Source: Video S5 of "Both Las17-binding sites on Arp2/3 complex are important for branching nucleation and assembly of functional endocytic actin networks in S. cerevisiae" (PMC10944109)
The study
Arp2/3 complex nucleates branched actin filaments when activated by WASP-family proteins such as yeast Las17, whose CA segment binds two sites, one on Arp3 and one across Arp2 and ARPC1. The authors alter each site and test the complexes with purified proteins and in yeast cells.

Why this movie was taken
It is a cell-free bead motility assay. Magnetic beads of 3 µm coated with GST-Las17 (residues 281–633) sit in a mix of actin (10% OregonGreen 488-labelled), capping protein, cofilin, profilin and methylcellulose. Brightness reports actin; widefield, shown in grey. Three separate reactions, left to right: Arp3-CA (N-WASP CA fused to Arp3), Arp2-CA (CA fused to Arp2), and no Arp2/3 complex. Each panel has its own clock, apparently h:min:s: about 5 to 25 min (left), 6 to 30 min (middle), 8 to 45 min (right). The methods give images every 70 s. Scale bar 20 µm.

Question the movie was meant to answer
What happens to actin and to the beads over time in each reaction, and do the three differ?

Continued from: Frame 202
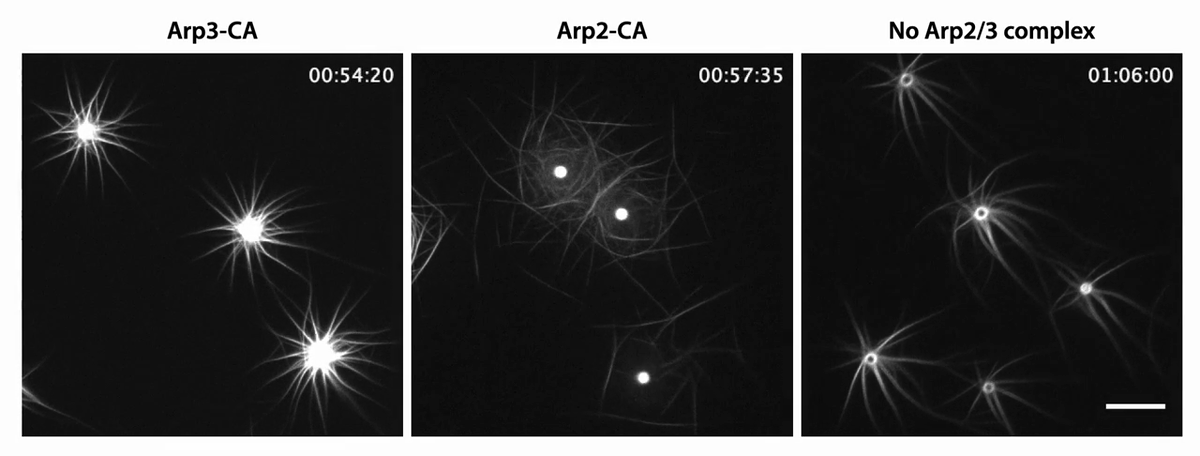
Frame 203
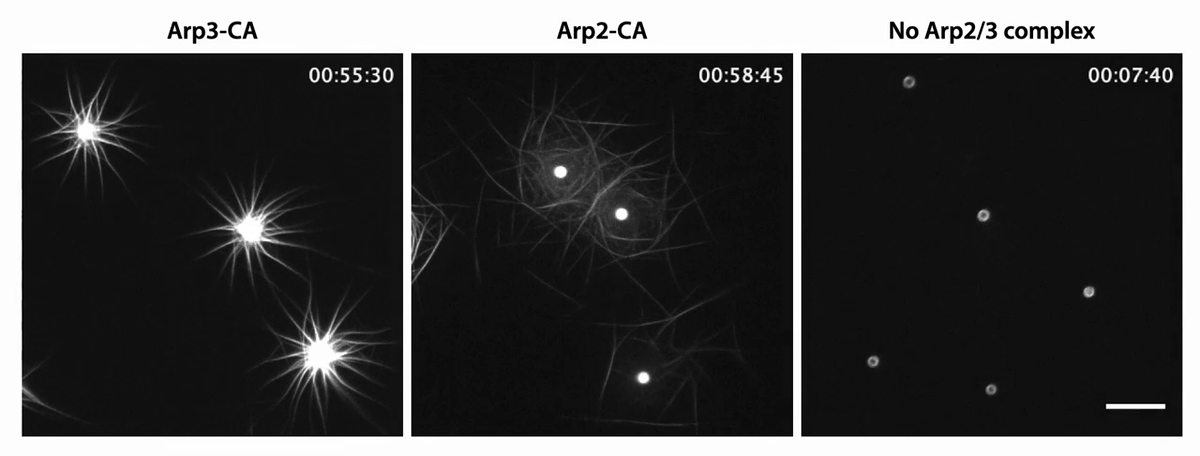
No actin disassembled here: the control panel has simply replayed from 7:40 after reaching 1:06, while the two fusion reactions advance 70 s with their stars and cages unchanged.

With the control's start and end side by side again, Las17's early actin rim predicts the later star only partly. At 7:40 no rim has distinct spots marking future strands. The central bead has the brightest rim and ends with one of the strongest stars, yet the lower-left bead looks no richer in actin than the right-hand one and ends with far brighter strands. Strand sites are therefore probably set later, as unbranched filaments lengthen and crowding gathers them. By 1:06 most strands are brightest at the bead and fade outward, as expected for anchored filaments of unequal length.

Strands from neighbouring beads approach or cross, yet bead spacing barely changes, so they exert no visible pull. The right-hand bead's centre is partly filled at both times, probably a focus difference, while the other four stay hollow.

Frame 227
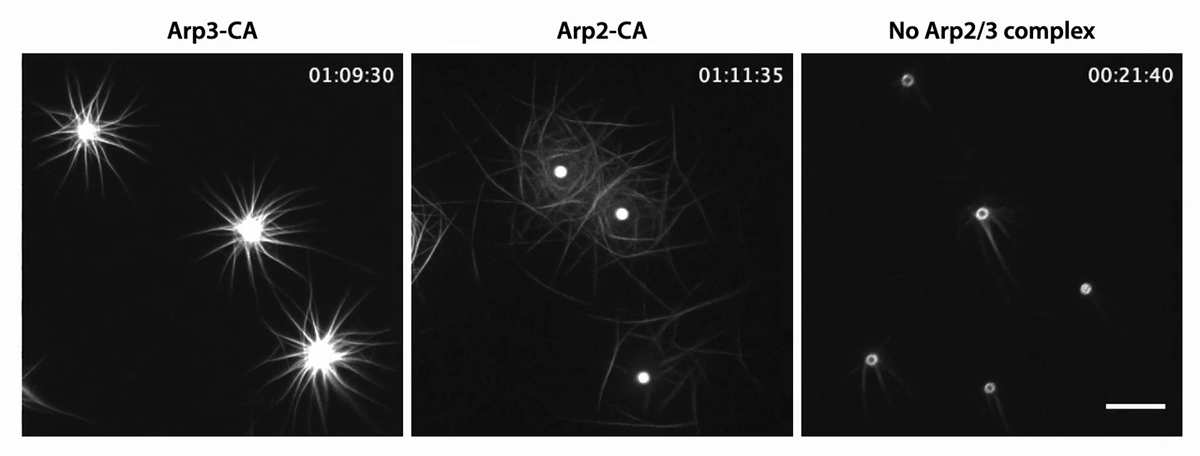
Las17 beads without Arp2/3 recruit strands one at a time, each bead on its own schedule. This is the same recording replayed, so it only refines the order. The central bead's strand is visible by about 12 min, followed by the lower-left bead at 15–17 min and the bottom bead by 17 min. The upper and right-hand beads show only faint ones by about 20 min. First strands mostly trail toward the same side; the central and lower-left beads add others around them by 21:40, so flow probably biases early strands more than later ones.

The central strand's visible reach roughly doubles to about 25 µm between 12 and 17 min, then changes little. That pace is compatible with barbed-end elongation, but bundling of filaments too faint to see could look identical. Its rim brightens as strands accumulate, consistent with filaments staying anchored at Las17, yet the bead barely moves.

Arp3-CA stars stay put and Arp2-CA bundles sharpen only slightly, extending both plateaus.

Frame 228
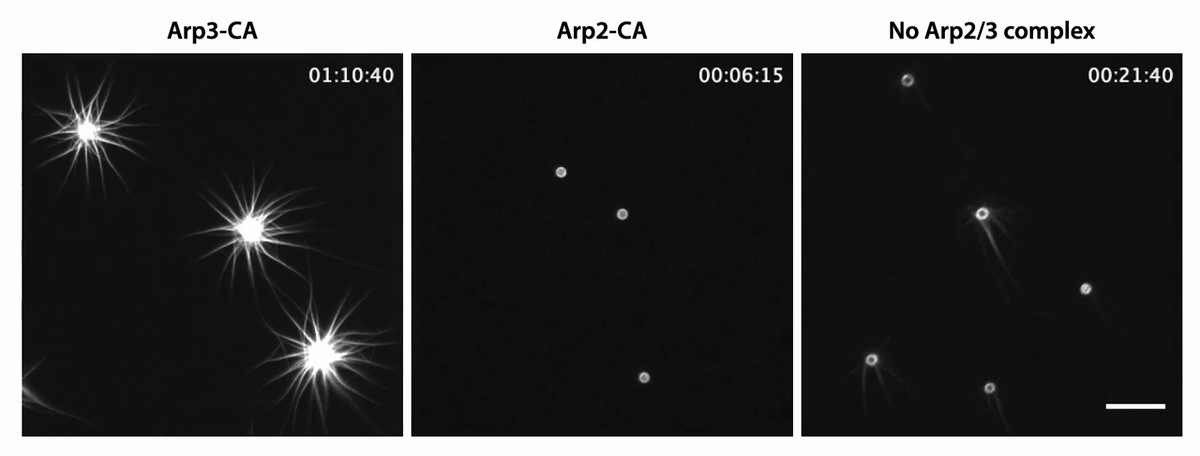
Nothing disassembled here: the Arp2-CA panel has replayed from 6:15, the control is unchanged at 21:40, and the Arp3-CA stars advance 70 s with the same spikes.

The reset helps explain why Arp2-CA beads start at different times. At 6:15 all three carry similar thin actin rims, including the bead that later fills and gains bundles last. If that rim reports actin held by Las17, coating differs little between beads, which weakens uneven coating as the cause of the stagger. Arp2/3 needs a pre-existing filament to branch from, so chance arrival of the first filaments probably sets each bead's delay. The first two to brighten are only about 25 µm apart while the late one sits about 55 µm from its nearest visible neighbour, so filaments shed by one bead might prime the next, though three beads cannot establish this. The field-edge bundles are also absent at 6:15, so they too assembled or condensed during the reaction.

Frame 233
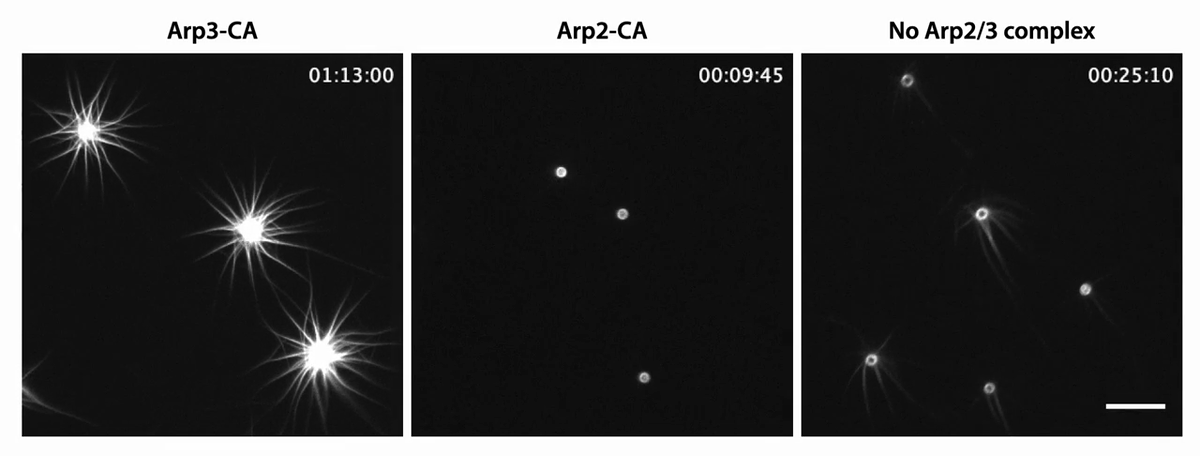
Without Arp2/3, Las17 beads add anchored filaments around their surface rather than only feeding one tail. Between 21:40 and 25:10 the central bead's faint side strands become clearer, several of them leaving sideways and then arching toward the trailing side, while its main strands stay attached and barely lengthen. The lower-left bead also gains faint strands, including some on its far side. I earlier took such curved strands as evidence against flow alignment, but flow could bend flexible bundles after Las17 anchors them. The far-side strands still show that flow does not dictate where they attach. The rims stay hollow and the beads stay put.

In the Arp2-CA replay, one bead brightens by 8:35 while its neighbours still look like their 6:15 state, so its actin accumulation begins locally rather than throughout the mix. Arp3-CA stars remain unchanged to 1:13, extending their plateau.

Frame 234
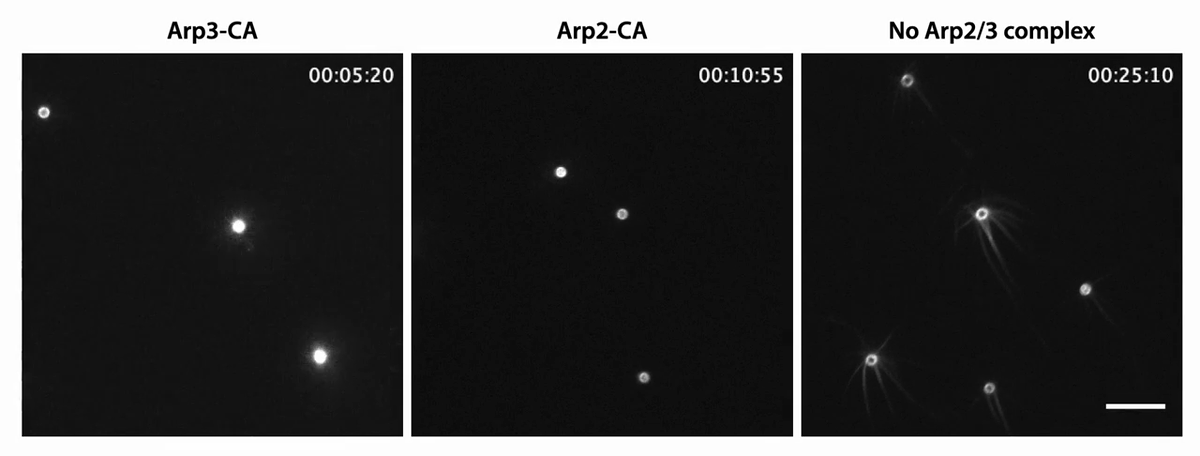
No actin disassembled here: the Arp3-CA panel has replayed from 5:20 and the control is unchanged at 25:10, while Arp2-CA advances 70 s.

The reset places the early stages of the two fusion reactions nearly side by side. At 5:20 the least advanced Arp3-CA bead is a bright ring, roughly matching what the leading Arp2-CA bead reaches only at about 10 min. The other two Arp3-CA beads already have dense cores with fuzzy fringes. Arp3-CA therefore probably starts assembly with a shorter lag at Las17, although display scaling and the delay between mixing and imaging could differ.

Arp2-CA's leading bead fills further by 10:55 while its neighbours stay thin rims, so its growth remains local.

By 1:13, long curved bundles from the middle and lower Arp3-CA stars meet or cross. The lower bead has hardly moved since 5:20, so these contacts produce no obvious pull on it.

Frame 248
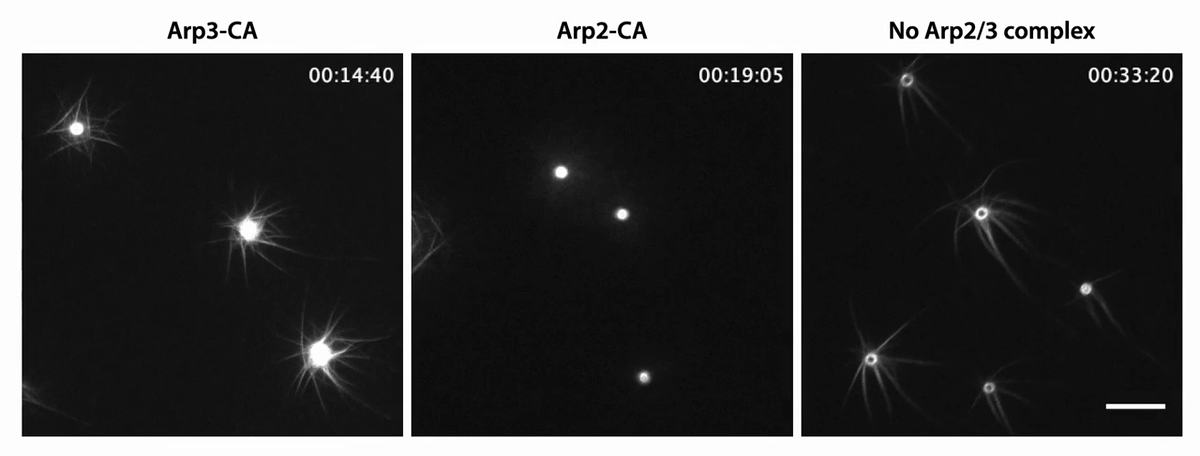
Arp3-CA networks begin lopsided, then close into stars, and the asymmetry does not drive the beads. This is the same recording replayed, but the order is informative. By 7:40 the middle bead's longest spikes leave mainly toward the right. Others then spread below it and, by about 13 min, to its left, while the core keeps widening. A propulsive tail should push a bead away from itself, yet this bead shifts about 3.7 µm toward its first spikes, two thirds of it before 7:40, and then slows. Flow that carries the bead and biases its early bundles fits better than failed symmetry breaking.

With Arp2-CA, the field-edge actin passes from diffuse haze at about 11 to 12 min to fibres by 18 min. Faint haze also surrounds the leading bead by about 12 min, shortly after its coat brightens, and spreads to 11 to 15 µm from it by about 16 min; haze around the second bead begins at about 16 min. The outward spread supports filaments coming from each bead.

Without Arp2/3, Las17's anchored strands mostly brighten and extend, including on the right-hand bead, and no haze forms.

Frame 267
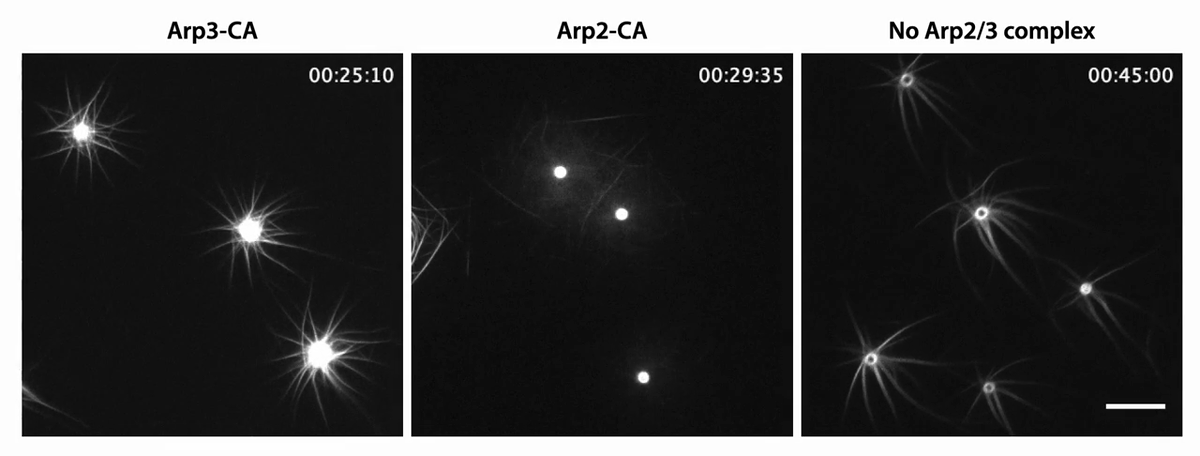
Arp2-CA actin crosses from diffuse filaments to bundles over only a few minutes, as expected if methylcellulose gathers filaments once they are dense or long enough. In this replay, haze around the upper two beads keeps thickening from 19 to 25 min. Fibres then emerge from it at 25 to 27 min, and by 29:35 they cross between the beads, while a nearly straight bundle about 20 µm long lies some 17 µm beyond the upper bead with no visible link to it. With capping protein present, such a bundle is probably many overlapping shorter filaments rather than single long ones. The third bead, in the same mix, has a coat and only faint haze with no clear bundles yet, so bundling starts locally rather than throughout the solution.

Arp3-CA spikes brighten and fill remaining gaps, notably on the middle bead's upper-left side, and more of them reach 15 µm. These bundles stay rooted, so crowding alone does not dictate cages. Without Arp2/3, Las17's anchored strands brighten and lengthen slightly, still without haze.

The upper Arp3-CA bead shifts only about 2 µm, continuing its slowing drift; no bead propels itself.

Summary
Las17 on the beads gathers actin and activates Arp2/3 complex, while capping protein, profilin, cofilin and crowding shape the filaments. Arp3-CA beads started early: at 5:20 two already had dense actin and one a bright ring. First spikes, probably bundles, appeared at 6:30 to 9 min on all three; they filled in, brightened and slowly lengthened until about 45–50 min, then plateaued to 1:13. Arp2-CA beads began as thin rims at 6:15 and gained bright coats one by one, at about 10, 15 and 21 min. Haze followed each within about 1–3 min and spread outward; loose curved bundles emerged from it at 25–28 min near the upper pair and from 31–33 min near the third bead, sharpening into cages by 1:11. Without Arp2/3, thin rims at 7:40 gained anchored strands from about 11 min; all five beads had them by about 28 min, growth slowed by an hour, and no haze formed. Panels loop separately, so apparent losses of actin are replay.

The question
The three reactions differ clearly. Arp3-CA builds dense stars of rooted spikes (26:20, 1:03:40), about nine tenths of the fibre signal near the bead being radial. Arp2-CA builds bright coats surrounded by mostly tangential, detached-looking bundles (28:25, 1:11:35). Las17 without Arp2/3 builds sparse anchored strands (36:50, 45:00). No bead shows tail-driven propulsion. One Arp3-CA bead shifted about 16 µm, fastest when no spikes were visible and already slowing before they appeared, so drift is likelier. In the paper's other movies of this assay, wild-type complex gives comet tails that move beads at about 1 µm/min for over an hour, and several binding-site mutants still make tails. If the mix was the same, neither fusion supports propulsion although both change actin assembly. With only three beads per fusion reaction, five in the control and no marker for branches, this movie alone cannot show which CA site is needed for propulsion or how much of the actin is branched.

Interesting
1. Las17 anchors strands without Arp2/3, yet Arp2-CA beads show none. Las17 fragments can nucleate actin without Arp2/3 (PMC5026357), and unoccupied WH2 domains of a related protein tether barbed ends (PMC5753033). Arp2-CA may generate filaments that detach, or consume actin elsewhere. The difference is clear; its cause is uncertain. Test by titrating Arp2-CA into the control, and imaging single filaments on Las17 surfaces by TIRF.

2. Around each Arp2-CA bead, haze trails the coat by minutes, but bundles come about 8–14 min after the haze. This suggests early release or outgrowth, then slower crowding-driven bundling; the third bead bundled from fainter haze, so density alone may not set the moment. I am confident of the order, less of release, because distant bundles could nucleate in solution. Test by varying methylcellulose, adding differently labelled actin midway, and using Arp2-CA with uncoated beads.

3. Arp2-CA beads with similar early rims start up to about 12 min apart. Autocatalytic branching may await chance first filaments; with three beads this is tentative. Adding preformed filament seeds should shorten and synchronise the delays, unless Las17 density, measurable with labelled protein, sets them.

